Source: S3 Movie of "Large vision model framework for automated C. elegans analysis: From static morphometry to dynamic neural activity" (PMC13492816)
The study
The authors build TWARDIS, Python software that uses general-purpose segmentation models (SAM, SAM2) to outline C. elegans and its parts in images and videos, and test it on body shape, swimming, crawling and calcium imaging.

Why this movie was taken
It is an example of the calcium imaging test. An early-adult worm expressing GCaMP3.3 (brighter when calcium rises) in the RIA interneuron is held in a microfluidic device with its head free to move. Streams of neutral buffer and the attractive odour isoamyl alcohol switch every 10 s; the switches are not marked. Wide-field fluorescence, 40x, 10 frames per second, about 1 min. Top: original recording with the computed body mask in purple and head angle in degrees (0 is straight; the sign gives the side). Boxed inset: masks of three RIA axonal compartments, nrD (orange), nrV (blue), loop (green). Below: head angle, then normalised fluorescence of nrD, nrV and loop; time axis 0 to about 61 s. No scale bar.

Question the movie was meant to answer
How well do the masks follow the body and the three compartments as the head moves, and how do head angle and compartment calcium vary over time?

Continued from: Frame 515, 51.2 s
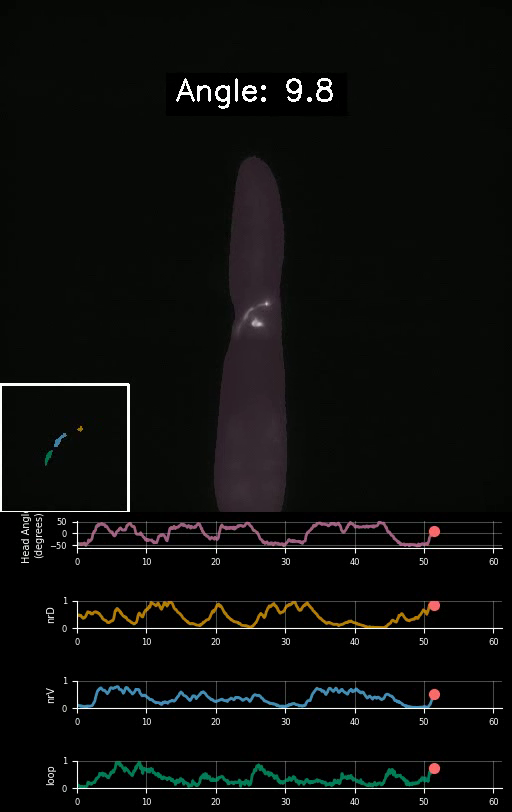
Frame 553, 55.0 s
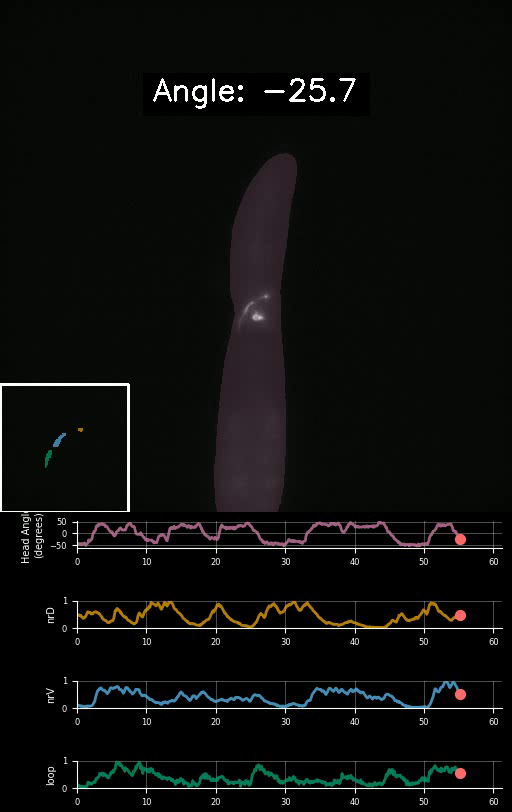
RIA's motor pattern separates nrV from nrD while the common input behind the last rise probably persists. As the head completes its ventral bend and stays near 30 to 39° until about 53.7 s, nrV climbs from 0.5 to the top of its scale near 53 s, then slips to 0.8, and nrD falls from 0.9 to 0.3. The loop stays at 0.6 to 0.8. In the similar bend near 36 s, nrV reached only about 0.7 with the loop below 0.3, so ventral SMD input and a shared, perhaps sensory, input may be adding here. The nrV stretch brightens in the recording as the nrD spot dims, making a common focus shift or bleaching an unlikely cause.

The head then swings almost 60° dorsally in about 1.3 s. As it leaves the ventral bend, another small shared bump appears: nrV returns to the top of its scale, the loop goes from 0.6 to about 0.75, nrD turns upward from 0.3, and the probable cell body brightens. After this brief rise, nrV drops to 0.5 and the loop to 0.55, while nrD recovers to 0.5, as expected if dorsal SMD input takes over. This release from a ventral bend therefore carries a shared rise like the earlier ones, only smaller because nrV and the loop were already high.

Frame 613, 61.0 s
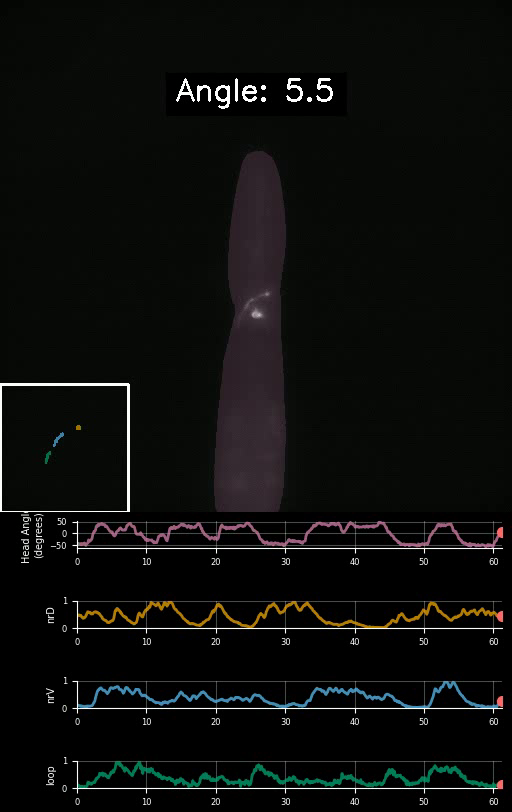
RIA returns to a dorsal-only signal through another deep, long bend, then begins to switch to a ventral one as the recording ends. The head deepens to about −46° by 56 s and stays between there and −55° for some 4 s. nrV falls from 0.5 to its floor and the loop from 0.55 to about 0.1, their axon stretches dimming in the recording, as expected when ventral SMD drive and the common input are withdrawn. nrD mostly holds between 0.5 and 0.7. It is still near 0.7 at −51°, so depth itself does not suppress dorsal feedback.

The head then swings from −51° to 5.5° in about 1.2 s. nrV rises from below 0.1 to about 0.25 while nrD slips to 0.45, consistent with a switch in SMD input. The loop stays near its floor, unlike during the similar ventral flip at about 50.5 s. A common signal therefore does not follow automatically from this swing; a sensory, spontaneous or internal-state input may decide when it appears, but unmarked odour switches leave that unresolved.

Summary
RIA is a head interneuron that keeps calcium signals partly separate along one axon. Known SMD motor feedback raises nrD calcium in dorsal bends and nrV calcium in ventral bends; sensory input can raise all compartments together [PMC6325537]. I inferred bend direction from nrD's position and activity; SMD was not imaged.

The head repeatedly switched sides, often within a second. nrD rose in dorsal bends (9.6–13 s, 18.7–20.2 s, 26–33 s) and sank over seconds in the ventral bends that followed. nrV was strong in ventral bends at 3–9 s, 33–40 s and 51–54 s, and near its floor in the deep dorsal holds at 28–32 s, 47–50 s and 57–60 s. Common rises, usually clearest in the loop, peaked near 6, 9, 18, 26, 38, 45, 51 and 54 s, and the probable cell body brightened with each. Nearly all came as the head left a ventral bend; the one at 51 s came as it left a dorsal bend. RIA thus combined a slow, local movement signal with an intermittent common one whose source remains unresolved.

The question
The movie answers this partly. The body mask follows the head through strong bends both ways (0.0, 44.1 s) and near straight (61.0 s). The three compartment masks stay in order and exclude the bright cell body, though nrV and loop nearly touch at times. Their lengths change, especially the loop's (0.0 versus 9.6 s), and nrD covers few pixels. Brightness in fixed patches placed relative to the cell body still follows the traces closely (r = 0.99 for nrD and nrV, 0.94 for the loop), so tracking errors do not create the main signals; the 18 s loop rise looks larger in the recording than in its trace. Without manual outlines or a calcium-insensitive reference, outline accuracy and focus effects cannot be measured.

Head angle ranges from about −55° to +47°. The nrV–nrD difference follows it closely about 0.8 s late (r = 0.9), but neither compartment reports angle alone, and nrD does not track bend depth. The loop follows angle hardly at all (r about 0.1). Unmarked switches prevent assigning odour responses.

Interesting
1. *nrD outlasts the dorsal bend.* nrD was still high after the flips at 13.4 and 33.3 s, then took about 1.5 s to halve. RIA may keep a short memory of recent movement, though sensor decay contributes. A lag behind head movement is known [PMC6325537]; its cause is uncertain. Test: image SMD and RIA together with a faster sensor.

2. *Similar ventral bends gave different nrV signals.* nrV was about 0.3–0.4 at 21–25 s, 0.7 near 36 s and maximal near 53–54 s, when the loop was also high. Feedback strength may vary, or common input may add to it. Moderately sure; focus could contribute. Test: add a reference fluorophore and compare muscarinic-receptor mutants.

3. *Common rises go with release from a ventral bend.* All seven such releases (near 4.5, 8, 17.5, 25, 38, 44 and 54 s) brought a loop rise, whereas dorsal releases at 13, 20, 33 and 60 s brought little or none; 51 s is the clear exception. Their uneven spacing rules out one odour cycle for all. In other work, odour removal during a bend causes both a whole-axon rise and head withdrawal, yet many recordings showed no overall link between loop calcium and head movement, and spontaneous events were common [PMC6325537]. The pattern is clear here, but it is one worm, its cause is open, and a position-dependent focus change could contribute. Test: record switch times, then compare constant buffer and glutamate-release mutants.

